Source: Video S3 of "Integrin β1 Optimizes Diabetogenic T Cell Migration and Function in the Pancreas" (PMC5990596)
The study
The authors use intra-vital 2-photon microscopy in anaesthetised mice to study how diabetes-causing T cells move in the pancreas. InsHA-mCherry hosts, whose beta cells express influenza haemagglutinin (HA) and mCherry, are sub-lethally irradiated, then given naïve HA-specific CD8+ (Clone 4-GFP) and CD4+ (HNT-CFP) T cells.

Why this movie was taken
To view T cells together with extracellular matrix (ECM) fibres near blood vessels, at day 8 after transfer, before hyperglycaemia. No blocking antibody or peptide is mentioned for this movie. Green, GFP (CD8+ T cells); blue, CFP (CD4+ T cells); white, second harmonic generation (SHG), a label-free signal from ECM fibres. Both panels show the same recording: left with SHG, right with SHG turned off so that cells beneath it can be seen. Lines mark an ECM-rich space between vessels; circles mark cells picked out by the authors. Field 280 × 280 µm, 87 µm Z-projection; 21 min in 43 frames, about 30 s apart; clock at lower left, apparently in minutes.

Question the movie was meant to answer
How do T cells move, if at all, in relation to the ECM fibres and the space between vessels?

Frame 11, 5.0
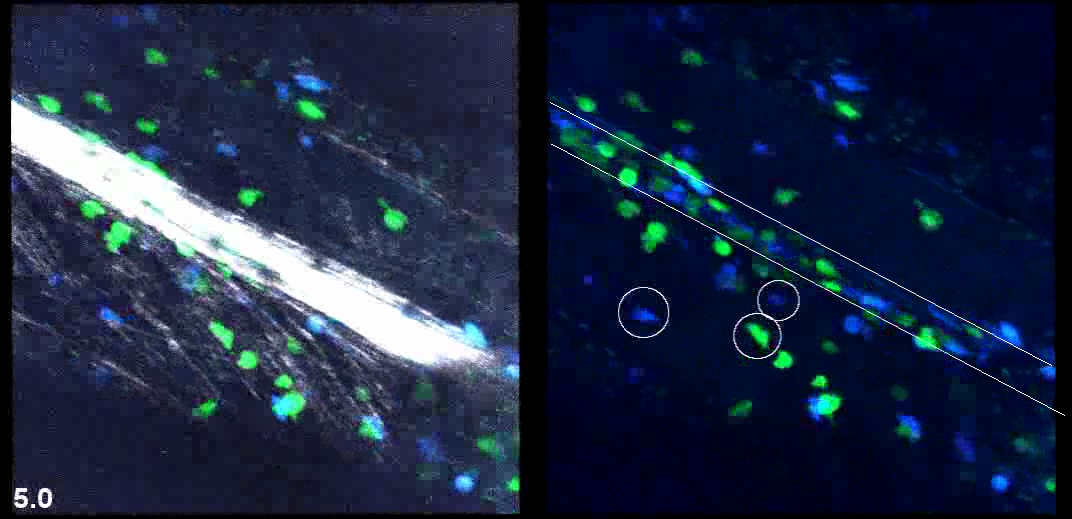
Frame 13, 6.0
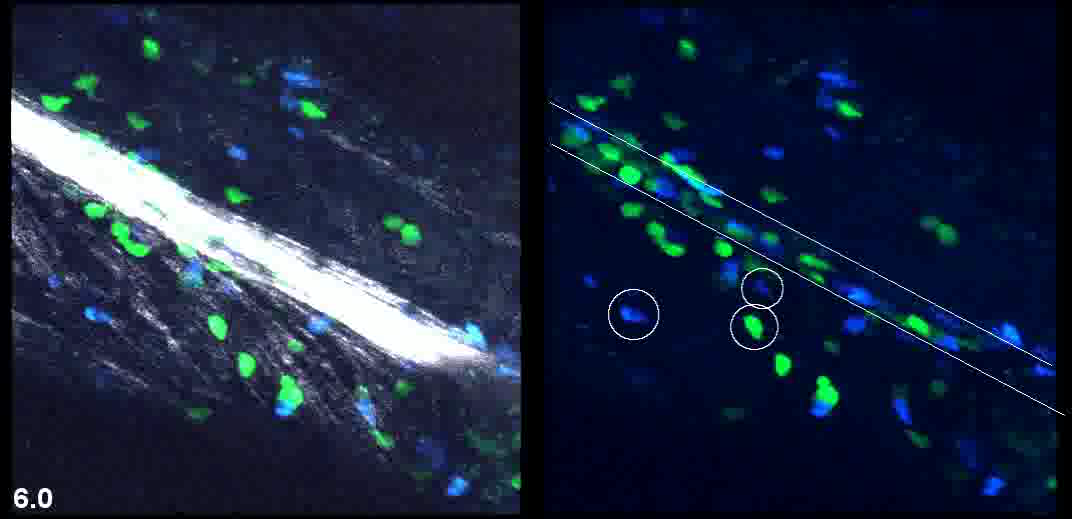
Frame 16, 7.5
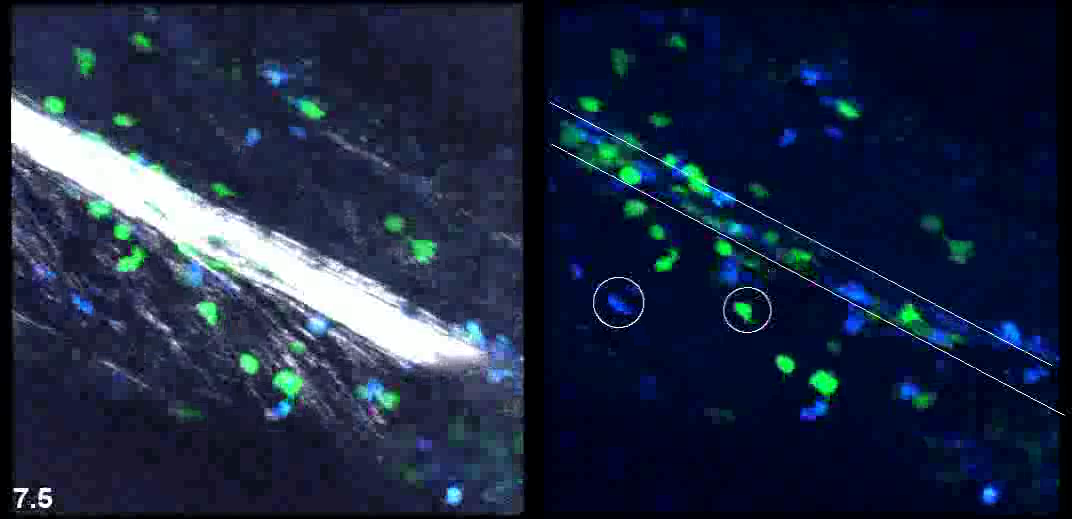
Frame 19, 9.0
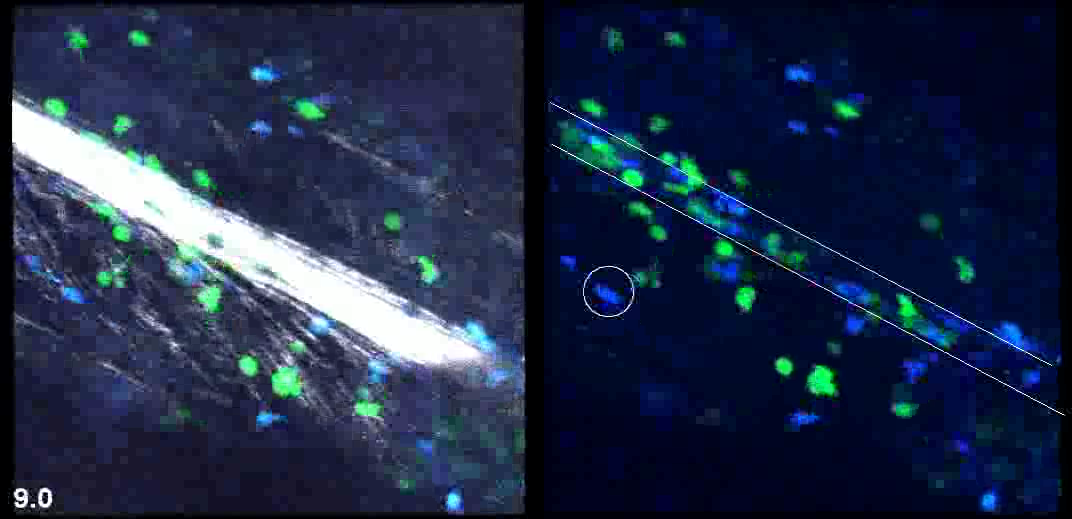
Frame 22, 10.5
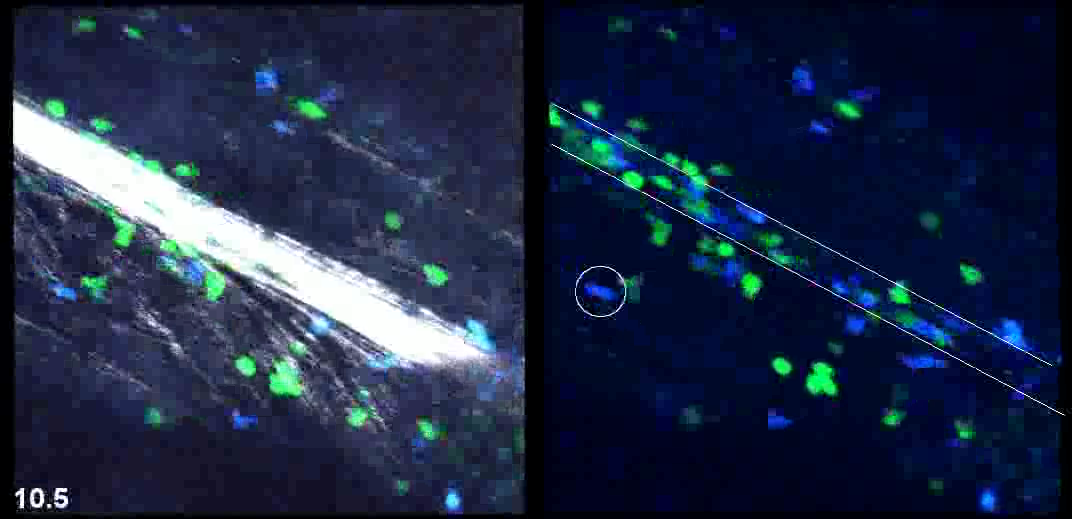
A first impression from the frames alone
A CD8+ cell retraces the path a CD4+ cell took about 5–9 minutes earlier. The notes describe a shared heading and an overtaking. Comparing circle positions over time suggests more: from about clock 16 to 20 the CD8+ cell passes through almost the same places the CD4+ cell occupied from about 7 to 15, within roughly 5 µm and with the same slight bend, at a faster pace. A shared chemokine heading would give parallel paths, not necessarily the same one. Path reuse by the other subset suggests a discrete physical route, such as a fibre bundle or pre-opened gap, or a trail left by the first cell. The movie cannot separate these, and two cells are few.

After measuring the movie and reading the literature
A killer T cell reuses a helper's path
In one recording beside a pancreatic blood vessel, one killer T cell crept along nearly the same 24-micrometre stretch that one helper T cell had used 5.5–8.5 minutes earlier and then passed it; the source paper already says that T cells here follow each other, and the cause is untested.

Two T cells in the same tissue can share a heading without sharing a road. Did the CD8+ cell really re-use the CD4+ cell's route?

What decides the cause is untested: the movie is an 87 µm projection with no depth, no fibronectin label and no perturbation. What was seen is one pair in one movie. With tissue drift removed, the CD8 cell stays within 3 µm of the CD4 path for about 24 µm, at clock 16–20, where the CD4 had been at 7.6–14.5; the lag falls from 8.4 to 5.5 min. Other drift corrections leave it within 5 µm. The shared bend is not shown.

The passages were not independent. The CD8 came from the side, touched the rear of the CD4 in projection at clock 9.5–10.5, fell back to about 34 µm, and then advanced. The CD4 had stopped; the CD8 passed it at about 2 µm and kept going. It was not simply chasing that cell, and the two were stacked in depth or squeezed side by side.

Is this more than chance? For this hand-picked pair, 4.3% of sideways shifts give as much overlap. Among 19 mesh tracks there are 3 reuse pairs against 0.15 expected, but none at the strictest threshold, and by eye only 2 are lane-like: this pair and a faint CD8 trailing the lower circled CD8. None of 4 other movies shows a clear repeat, although S4 is too short to inform.

A lane is the likeliest cause, at about 60%. Figure 4A changes the setting: a wide vessel lies under this mesh, so the cells are crawling along a vessel wall, where the paper reports vessel-aligned tracks. The lower lane parallels an SHG strand 4–5 µm away, but the shared upper route is on no SHG maximum. An SHG-dark fibronectin strand is possible, since T cells use these in skin, but it was not seen. Coincidence, attraction or a trail remain open. The faster second pass proves nothing: two papers on this model disagree about CD8 and CD4 speed.

The source paper got there first. Its Discussion says T cells follow each other for more than 5 min, one or two events per 15-min movie, data not shown, and offers both paths of least resistance and chemokine trails. None of the figures I viewed plots it. What is left as new is one measured example across subsets.

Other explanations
1) Projection coincidence along a shared vessel-parallel heading, about 20%. For: 87 µm projection, post-hoc pair, 4.3% chance for this pair; at passing, 2 µm centre distance without deflection means stacked in depth or squeezed side by side. Against: 2 lane-like pairs among 19 tracks.
2) Attraction to, or a trail left by, the CD4, about 14%. For: near-contact before following. Against: CD8 first fell back to 34 µm and did not stop at the arrested CD4; the lower lane has no CD4 leader. Not excluded.
3) Gap opened by the first cell, about 6%. The second pass was faster (6.0 vs 3.5 µm/min), but in one pair this cannot be separated from ordinary cell-to-cell variation; the lower CD8, with no leader seen, moved at 6.3. Subset speed does not settle it: PMC5778106 gives CD8 7 vs CD4 5 µm/min, whereas the source paper finds no difference in exocrine tissue (Fig. 2F).
4) Annotation, drift or repeated-frame artefact: rejected.

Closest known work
Nearest: PMC5990596 (source, opened): T cells following each other for >5 min, data not shown, with least-resistance paths or trails suggested. Left as new: one measured CD8-after-CD4 example with lag and sideways distance.
PMC5778106 (opened at passages; same lab and model): CD8 faster and CD4 more arrested in exocrine tissue, CD4/CD8/APC contacts; no path reuse in the passages read.
PMC7393769 (opened at passages): Th1 cells move along fibronectin fibres in inflamed skin, some distinct from SHG; makes an SHG-dark lane plausible; no successive-cell reuse in the passages read.
Only search entries read, not opened: PMC12307229 (leukocytes follow least-resistance paths and transiently dilate them), PMC2933709 and PMC7907143 (fibre networks as T cell routes).

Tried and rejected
Dwell-counting overlap test with bleed-through double counts, replaced in checks. Whole-S3 test (4 vs 1.25) set aside: shifts out of the dense bundle lower the null. S2 excess in a 12-draw null (11 vs 5.8) weakened to p 0.10. Automatic track of the faint lead CD4 jumped to the circled cell, redone in a check. My first draft explained the pace difference by subset speed; Fig. 2F contradicts that as a general rule, so it was withdrawn.

